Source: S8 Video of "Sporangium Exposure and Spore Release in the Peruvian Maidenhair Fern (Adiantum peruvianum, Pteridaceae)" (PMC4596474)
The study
The authors use time-lapse and high-speed filming, together with microscopy, to study how this fern exposes its sporangia (spore capsules) and how spores leave them. Sporangia sit on the underside of false indusia, which are flaps at the leaflet margin. Each has a stalk and a ring of special cells, the annulus.

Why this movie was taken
It records a sporangium in situ, still attached to its false indusium; in other recordings sporangia were held by the stalk with tweezers. Untreated plant material, no stain or fluorescent marker, greyscale, single view. Recorded through a microscope (which of two is not stated) at 80,000 frames per second, so 12.5 µs between recorded frames; the file plays at 20 fps. Recordings were made at 22-25 °C and 50-60% humidity. The original 72 x 110 pixels were enlarged without interpolation, so the image is blocky. No clock, scale bar or labels; typical sizes are sporangium about 310 µm long, stalk about 400 µm, spore about 50 µm.

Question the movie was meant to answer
How, if at all, do the parts of an attached sporangium and its spores move during this brief recording?

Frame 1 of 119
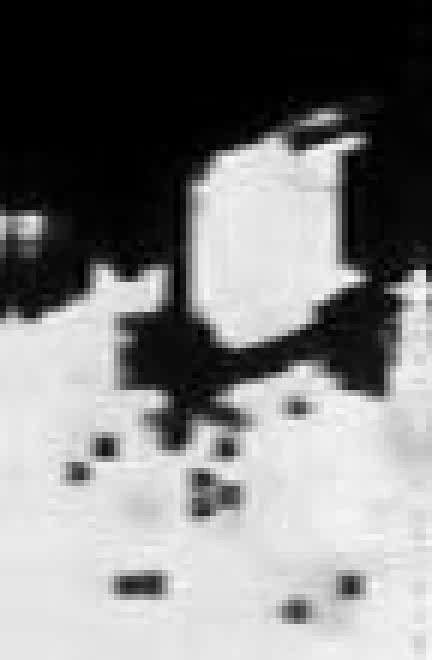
The system is a fern sporangium, a water-driven catapult, still held by its stalk on the false indusium. In other leptosporangiate ferns, drying annulus cells lose water, their thin outer walls are drawn inward, and the annulus bends backward, tearing the capsule open. Tension in the remaining water stores elastic energy until cavitation bubbles form, and the annulus then snaps back and throws the spores (PMC4959704). At 12.5 µs per frame, 119 frames span about 1.5 ms, long enough to test whether this happens here, and whether the stalk and indusium stay still or recoil.

Everything is in silhouette, so individual annulus cells and any bubbles cannot be resolved. The false indusium and neighbouring sporangia probably form the dark mass above; a thin strand descending from it is probably the stalk, leading to an irregular, spread-out body. Its two dark lobes joined by a thin arm match an opened capsule, with a basal and an apical cup joined by the backward-bent annulus. About ten compact bodies of spore size lie clear of it, singly or in small clusters, while others seem to project from its lower edge. They need not be its own: in another recording from this study, spores cling to both cups while the capsule opens, so neighbouring sporangia may have shed them. One frame cannot show whether these are in flight or resting on something, or whether the annulus is still cocked or has fired; their motion will decide.

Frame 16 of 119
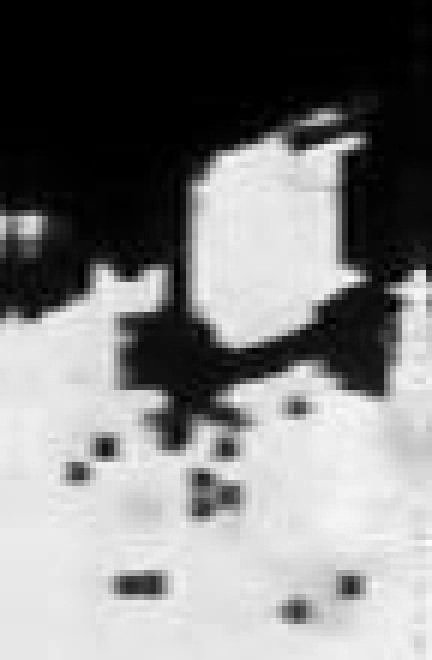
The sporangium holds still for these roughly 190 µs: the capsule, its probable stalk and the tissue above keep their outlines. The annulus has therefore not visibly snapped here. In other ferns it bends back slowly, over seconds or longer, as its cells lose water, so a cocked annulus under tension would look just as motionless now as one that has already fired; the stillness cannot separate the two.

The separate spores are more telling. Each stays in place to within about 1 µm, including the cluster of three below the capsule. Taking a spore as about 50 µm, one moving at 1 m/s would have travelled nearly four spore diameters, and even one sinking at a few centimetres per second would have moved by several micrometres. They are thus neither freshly catapulted nor falling, and are probably spores shed earlier, by this or a neighbouring sporangium, that lie on a surface behind or in front of it.

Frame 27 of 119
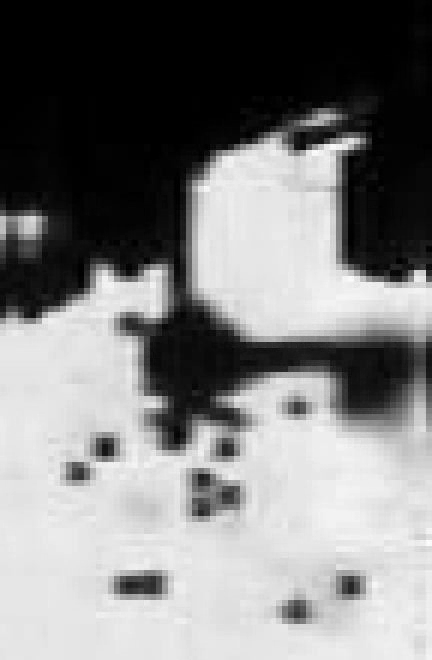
The annulus has probably just fired, and the sporangium is caught mid-snap: after holding still to frame 26, where only the far end of the arm starts to give, the arm joining the two dark lobes swings by about 30° within a single 12.5 µs step, pulling its far lobe clear of the tissue, down and outward. That lobe, probably the distal capsule cup with the spores it holds, moves about one and a half to two spore diameters, roughly 5-8 m/s, and blurs within the exposure. The near lobe also shifts toward the arm by about a spore's width, so the whole capsule is deforming or recoiling.

The earlier stillness was therefore probably a cocked annulus. Such a sudden start after stasis fits cavitation releasing stored elastic energy, as known in other ferns; slow drying could not drive it, though bubbles remain unresolved here. The indusium and upper stalk have not visibly moved yet. No spore has clearly left the moving lobe, and the separate spores stay put, supporting earlier shedding.

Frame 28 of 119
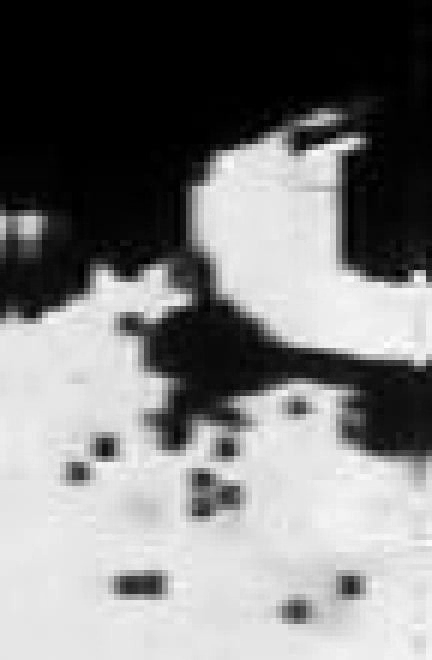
The sporangium is still in the fast phase of its snap, and the reaction now reaches its stalk. Within 12.5 µs the arm, probably the annulus, tilts further from the tissue. Its far lobe drops by roughly a spore diameter, about 3-5 m/s, and partly leaves the view. The near lobe is drawn toward the arm, and the stalk beside it shifts by up to a spore's width while its upper attachment and the indusium hold still. The stalk thus acts as a flexible tether, so some of the released elastic energy probably goes into swinging the whole capsule rather than only closing it.

The far lobe's edge is crisper than before, which may mean it slowed during this exposure. Two spore-sized bumps now show on its inner side, probably spores still carried along, but none has visibly separated. The surrounding spores keep their places, as do small projections below the near lobe, which are probably not part of the moving capsule.

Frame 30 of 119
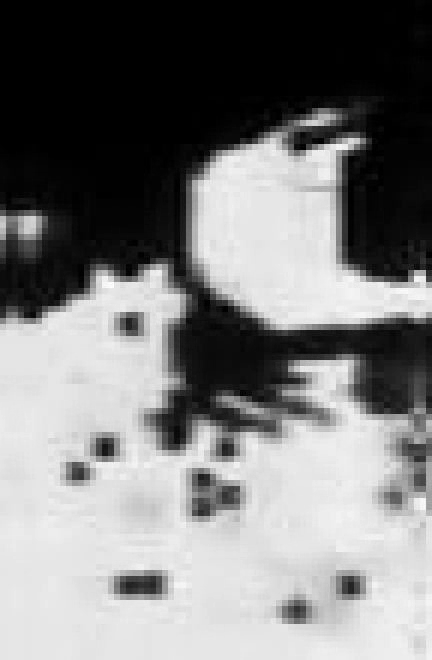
The sporangium is now releasing spores, because its far lobe reverses while its cargo keeps going. The arm, probably the annulus, swings back toward the tissue until it is about level, and the lobe rises by about one and a half spore diameters in 25 µs, roughly 3 m/s. A spore-sized body that had been a bump on that lobe separates and travels on away from the tissue at about 5-6 m/s, with a column of others beside it at the edge of view. The lobe, solid until now, begins to let light through, as a cup losing its load would. Its sharper outline earlier therefore probably marked its turning point. In another recording from this study, of a sporangium held with tweezers, most spores likewise leave this cup about 40 µs after the snap starts. In other ferns, water flow through the annulus walls arrests the closure, letting spores fly out; here stalk recoil may add to the reversal.

The near lobe shifts by about a spore's width toward the arm, and streaks now extend from its underside, probably spores moving at several m/s, while the small fixed projections there keep their places. A spore that had touched this lobe stays put as it withdraws, as do most other separate spores.

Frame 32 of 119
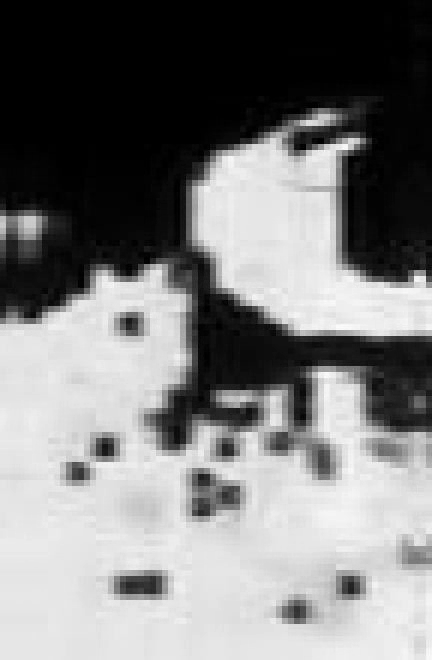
The sporangium has passed from snapping to coasting, and its near half is now shedding spores too. At least two or three bodies come free of the streaks under that lobe and fly at roughly 4-6 m/s, away from the tissue and obliquely toward the space below the far lobe. The lobe itself follows the same sideways course at only about 1 m/s, so the spores probably keep velocity from the snap while the capsule slows around them. A narrow projection left hanging there may be torn capsule wall or a row of spores.

The arm, probably the annulus, stays nearly level as it and both lobes drift together by about half a spore diameter or more. Rapid bending has thus given way mostly to whole-capsule recoil, and the stalk now shifts close to its attachment while the indusium stays still. The spore thrown earlier from the far lobe continues at about 5 m/s, close to the peak launch speed reported for this species (5.0 m/s; PMC4959704).

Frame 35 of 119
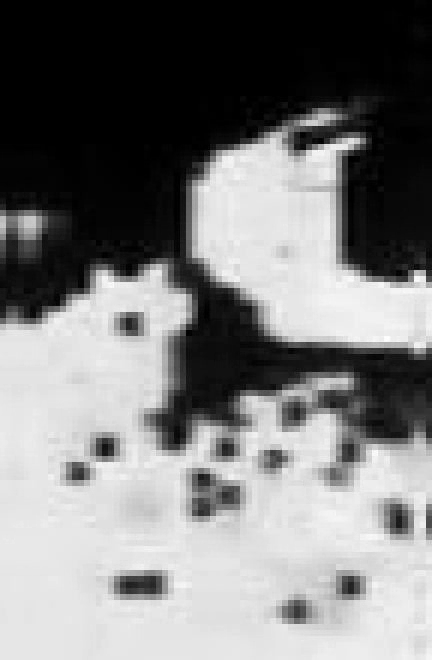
The sporangium is now swinging back while its spores fly on, so the two have decoupled. Near and far lobes pause together at the start of the interval, then both shift back toward the stalk side by half a spore diameter or more, at about 1-2 m/s. The arm then sinks slightly from the tissue, still roughly level. Because the whole capsule moves while the stalk's attachment and the indusium hold nearly still, the bent stalk is probably acting as a spring, although renewed annulus motion could contribute. As the near lobe withdraws, a bulge grows on its tissue side beside the stalk, either part of the lobe or something it leaves behind.

The leading spore from the near lobe holds a straight course at about 5 m/s with little or no slowing, as expected if air drag acts over longer times. A second follows at roughly 3-4 m/s. The narrow projection breaks into spore-sized bodies, so it was probably a row of spores rather than torn wall. Release thus outlasts the snap: late spores seem to leave as the capsule withdraws from them. Spores shed earlier remain in place.

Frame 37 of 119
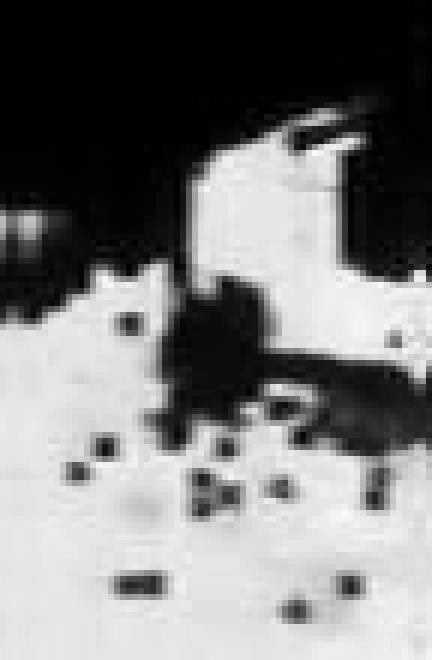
The annulus is probably moving again, because the capsule's two halves draw together instead of only swinging as a unit. The far lobe sweeps back toward the near lobe by about one to two spore diameters in 25 µs, roughly 2-4 m/s, while the near lobe moves the same way by about half a spore diameter. The gap narrows and the arm tilts outward, so stalk recoil alone no longer suffices; elastic rebound of the annulus is likely, though capsule rotation in depth could mimic it. The bulge on the near lobe's tissue side now stands out, several spores large, with a notch opening between it and the stalk. It may be a clump of spores or a torn wall piece that is not following the lobe back.

Spores continue outward independently. The leader leaves the view, a pair follows at about 3-4 m/s, and a slower one travels at about 2.5 m/s. The far lobe now meets or overlaps another late spore, possibly deflecting it. A small body, perhaps a spore or wall fragment, appears on the tissue side of the arm near its far end, so ejection may not be entirely outward.

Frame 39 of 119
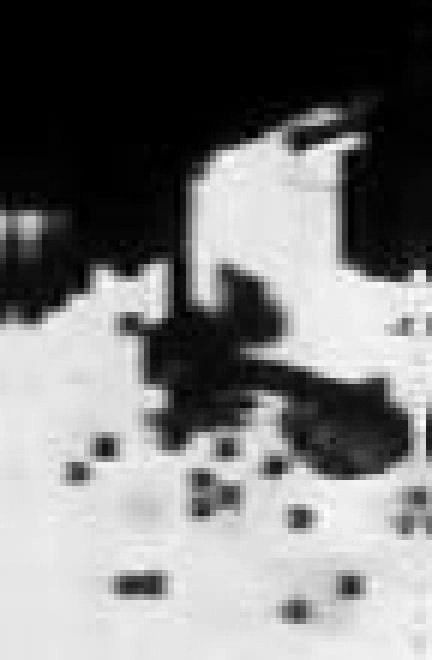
The annulus is probably still rebounding, and the returning capsule now knocks a spore off course. The far lobe sweeps toward the stalk side and outward at about 2-3 m/s, steepening the arm's tilt. A late spore at its inner edge travels ahead of it at 3-4 m/s, toward the stalk side, opposite to the sideways course of earlier spores. This supports the deflection I suspected, although the lobe could simply have released it.

The near lobe's stalk-side edge shifts until it meets or overlaps a spore shed earlier. The bulge on its tissue side does not follow: gaps open between it and both stalk and arm, so it is probably a separate body parting from the lobe, a spore clump or piece of torn wall, rather than part of a rigid capsule. It still touches or overlaps the lobe, so wall hinging on the capsule is not yet excluded.

Free spores keep flying outward: the pair at about 4 m/s, the single one nearly 3 m/s. The small body near the arm's far end travels toward the indusium and away from the stalk side at about 1.5 m/s, while the indusium hardly moves.

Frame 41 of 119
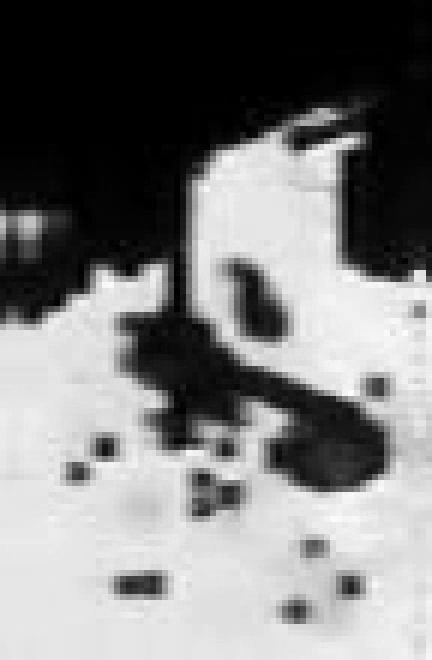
The sporangium is still swinging back, and its withdrawal now leaves pieces behind. Both lobes move toward the stalk side by a half to a full spore diameter, at roughly 1.5-2 m/s. The far lobe also sinks outward, so the arm tilts further. Stalk recoil probably dominates now, since the lobes hardly close on each other.

The tissue-side body now stands clear of the near lobe and moves slowly the other way, away from the stalk, at just under 1 m/s. It is therefore not wall hinging on the stalk. About four spore diameters long and two wide, it may be a torn wall piece or a clump of spores. A spore on the far lobe's tissue side likewise separates by staying still, either released with little velocity or shed earlier and uncovered.

The deflected spore keeps its course at nearly 4 m/s and now overlaps the resting cluster of three. The cluster is not displaced, so the spore is probably passing at another depth. The pair has left the view.

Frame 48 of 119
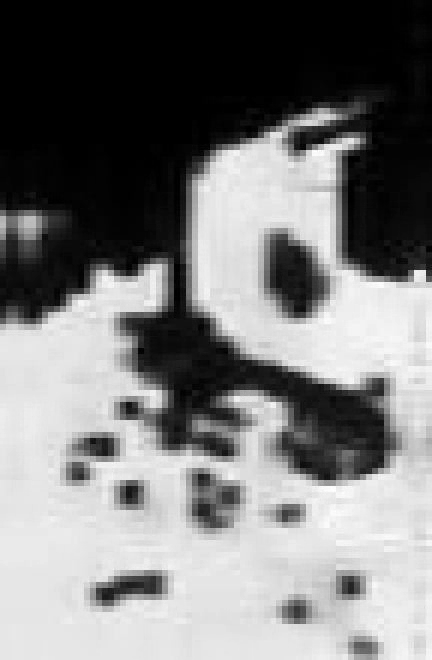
The sporangium reaches the end of its return swing and starts back, shaking out slower spores as it turns. Both lobes creep toward the stalk side until about frame 43-45, then move away from it, the far lobe also rising toward the tissue by roughly half a spore diameter or more. This smaller second reversal suggests damped oscillation of the bent stalk, perhaps with the annulus flexing too.

Around the turn, at least two or three spores leave the near lobe toward the stalk side, the clearest at about 2 m/s. Another leaves the far lobe outward at about 1.5 m/s. Probably they keep the velocity of the return swing, so recoil scatters spores in several directions.

The tissue-side body drifts toward the indusium at about 1 m/s and changes outline, so it is probably a free, tumbling spore clump or wall fragment. The spore beside the far lobe has not moved, so it was probably shed earlier and merely uncovered. The deflected spore crosses the resting cluster and pair at nearly 4 m/s without displacing them, confirming different depths.

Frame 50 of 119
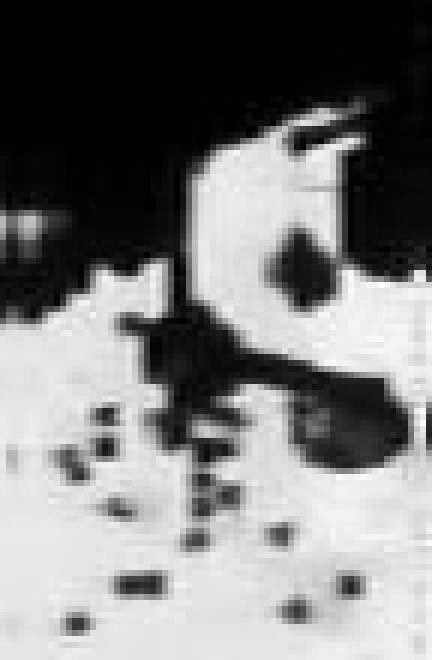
The sporangium is now swinging as one piece on its stalk, away from the stalk side, while the spores it shook loose at the turn fly on the opposite way. Both lobes shift in that direction by about half a spore diameter, near 1 m/s. The far lobe also rises slightly and the arm levels, but the gap between the lobes hardly changes. Stalk rebound therefore probably dominates, with little new annulus bending.

At least three late spores continue toward the stalk side at about 1.5-2 m/s, some also moving outward. One of them clears the resting cluster without disturbing it. The far lobe's outward spore keeps about 1.5 m/s. This divergence supports release by the reversing capsule. The deflected spore, now clear of the resting pair, keeps nearly 4 m/s.

The far lobe merges in silhouette with the stationary spore on its tissue side without pushing it, consistent with another depth. The tissue-side body still turns and drifts toward the indusium, which stays still.

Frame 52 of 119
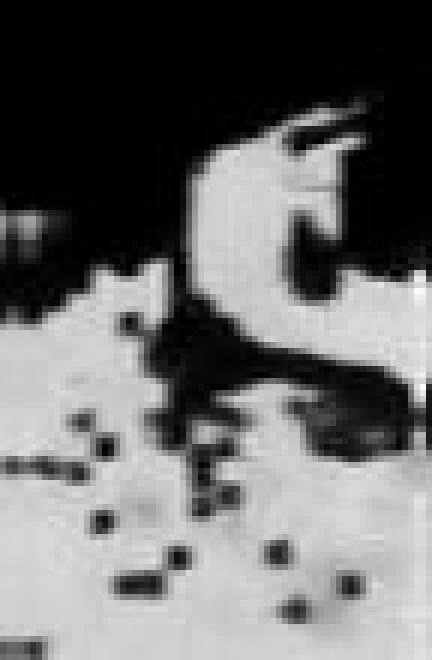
The sporangium continues its stalk-driven swing away from the stalk side, at roughly 0.5-1 m/s. The far lobe now also lifts toward the tissue at about 1 m/s and the arm levels slightly. Because its inner edge retreats a little more than the near lobe moves, some annulus unbending or rotation in depth probably accompanies the stalk rebound. A spore-sized bump shows on that inner edge, where a separate spore lay before the snap, so it is probably that spore being uncovered rather than cargo. The far lobe stays paler and patchier than it was before the snap, as expected if light now passes through the wall of a largely emptied cup.

As the near lobe withdraws, the spore it had overlapped on its stalk side stands almost clear, in the same place, so it was merely covered and not dragged along.

Spores shaken loose at the turn keep straight courses at about 1.5-2 m/s, and the deflected spore reaches the edge of view at nearly 4 m/s, none visibly slowing. The tissue-side body, still drifting at about 1 m/s and turning, now meets or passes over the edge of the indusial tissue, so ejected material may land back on the leaflet.

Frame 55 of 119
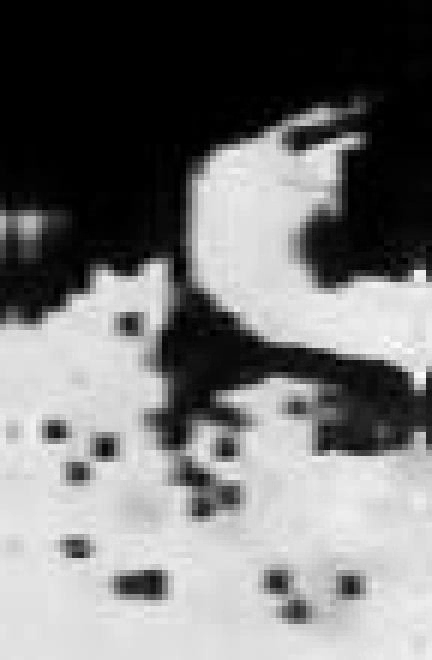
The stalk's rebound still carries the sporangium away from the stalk side, now at only about 0.5 m/s. The near lobe's upper edge clears the spore it once covered, the far lobe partly leaves the view, and the arm lifts slightly toward the tissue. The near lobe's lower tip hardly moves, so the capsule is probably rotating on the stalk as well as shifting, unless that tip is a separate resting body.

The spore-sized bump on the far lobe keeps its place as the lobe withdraws, confirming that it is a stationary spore and not cargo.

Late spores follow independent, nearly straight courses at about 1.5-2 m/s, two toward the stalk side and outward, another directly outward. One of the first pair overlaps the resting pair without displacing it. Below the near lobe, another spore-sized body slips toward the stalk side at about 1 m/s, probably a late release. The tissue-side body merges with the indusial silhouette, though landing cannot be told from passing at another depth.

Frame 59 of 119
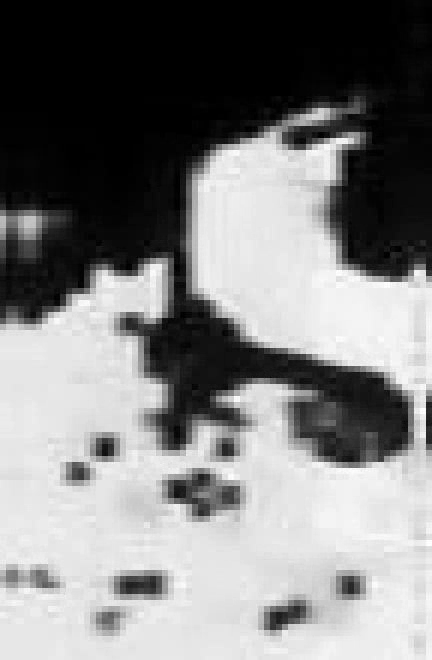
The sporangium has turned again and now swings back toward the stalk side. After a near-standstill at frames 55-56, both lobes move by about half to one spore diameter, up to roughly 1-1.5 m/s, slower than the previous return swing. The far lobe also sinks slightly outward and the arm tilts. Turns near frames 32-33, 43-45 and 55-56 are evenly spaced, giving a period of about 0.3 ms. This regularity fits damped bending of the stalk, with only slight annulus flexing, rather than further cavitation events.

The returning lobes meet or cover the stationary spores beside them without pushing them. The near lobe's lower tip stays fixed through this turn, so it is probably a separate resting body.

The tissue-side body keeps moving past the indusial edge and disappears into the silhouette, so it did not land there. Late spores continue at about 1-2 m/s, one clearing the resting pair without displacing it; no new release is clear.

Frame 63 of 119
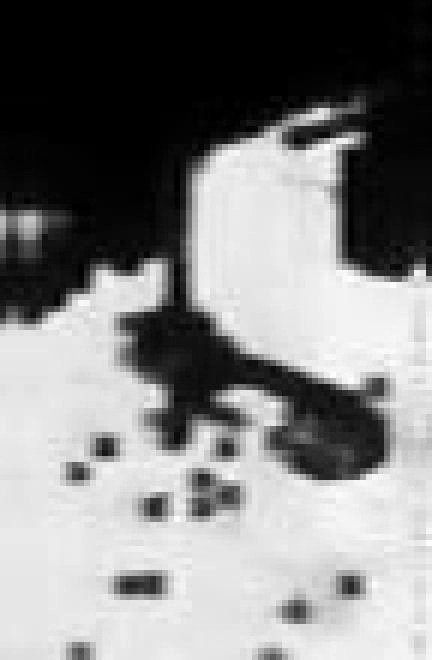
The stalk is still carrying the sporangium through its third swing, toward the stalk side, and has not yet turned it. In 50 µs the far lobe moves by about a spore diameter, near 1 m/s, and the near lobe by about half as much. The far lobe also sinks outward and the arm steepens, so the capsule is probably rotating on the stalk as well as shifting, rather than showing new annulus bending. With a period of about 0.3 ms, the next turn would fall near frames 67-68, so continued motion here fits damped oscillation.

The far lobe uncovers the spore on its tissue side in its old place, confirming that it is not attached cargo. The near lobe merges with the stationary body beside it, while the small projections below keep still and probably do not belong to the capsule.

One late spore clears the resting cluster at about 1 m/s without disturbing it. Two others reach the outer edge of view at roughly 1.5 m/s. No new release is clear.

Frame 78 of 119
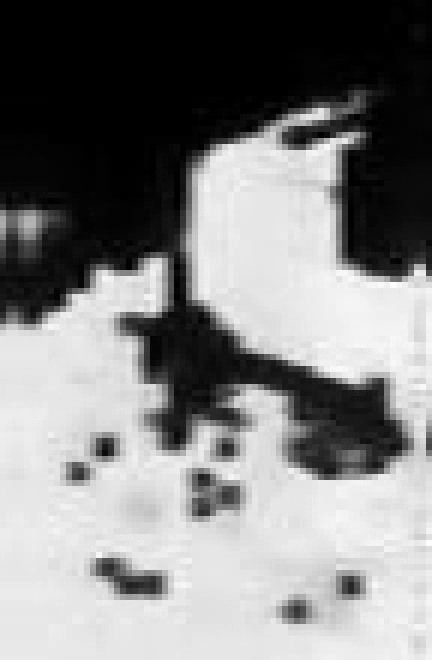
The stalk's spring is still swinging the sporangium with less and less energy. Both lobes continue toward the stalk side and turn near frame 68, as the 0.3 ms period predicted. They then move back by about a spore diameter, averaging roughly 0.4 m/s and nearly stopping by frame 78. The far lobe, which left the view on the previous outward swing, now stays mostly inside it, so the oscillation is visibly damped, probably by air drag and internal friction in the stalk tissue.

The arm sinks and lifts with each swing, and the lobe's paler patches return in similar form when it passes the same position. They probably reflect tilt of the opened, largely emptied cup. The stationary bodies beside both lobes are covered and uncovered in place.

The last slow spore tumbles outward at about 0.8 m/s and reaches the resting pair without displacing it. No new release is clear, although a body, perhaps a spore, appears at the edge of view beyond the far lobe.

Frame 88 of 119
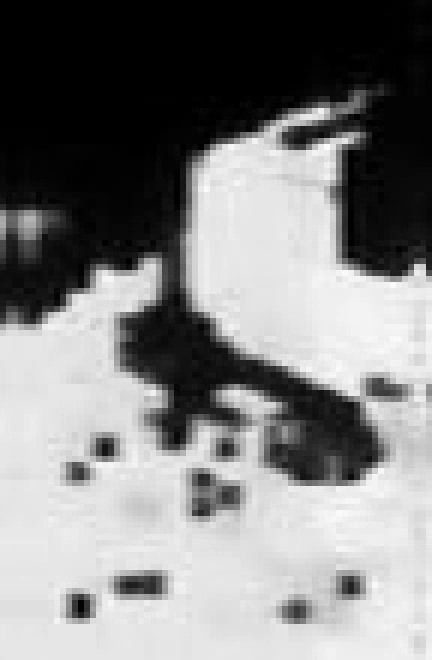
The stalk has turned the sporangium for a third return swing toward the stalk side. After near-standstill around frames 76-80, close to the turn expected from a 0.3 ms period, both lobes move by somewhat less than a spore diameter, peaking at roughly 0.6 m/s and slowing by frames 85-88. The upper stalk leans the same way by several micrometres, which fits stalk bending as the spring. The arm again sinks outward and the lobe's paler patches shift together, fitting tilt of the open capsule more than renewed annulus bending.

The far lobe uncovers the spore on its tissue side, unchanged in place, and from about frame 84 a second, fainter body shows beside it and draws away from the stalk side at less than 1 m/s. The pair looks like one elongated body, but the resting spore itself does not turn. The second body may be a late spore or a wall fragment; where it came from cannot be told.

The last slow spore clears the resting pair at about 0.7-0.8 m/s without moving it, still travelling outward and stalkward. No new release from the capsule is clear.

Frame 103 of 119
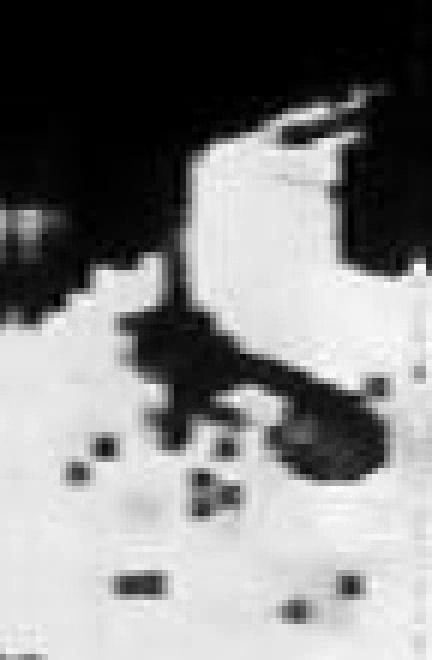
The stalk's spring is running down, so the sporangium now makes only a shallow swing away from the stalk side. After hardly moving through frame 91, both lobes shift by about half a spore diameter, roughly 0.2-0.3 m/s. They turn near frame 99, as a period just under 0.3 ms predicts, and have just begun to return, the far lobe sinking again. The arm and lobes still move together, giving no sign of another annulus snap.

The resting spore on the far lobe's tissue side is again alone, because the second body that overlapped it has moved off toward the edge of view.

The last slow spore keeps about 0.7-0.8 m/s, still tumbling, and leaves the view. No new release from the capsule is clear, although a small body briefly appears at the edge beyond the far lobe.

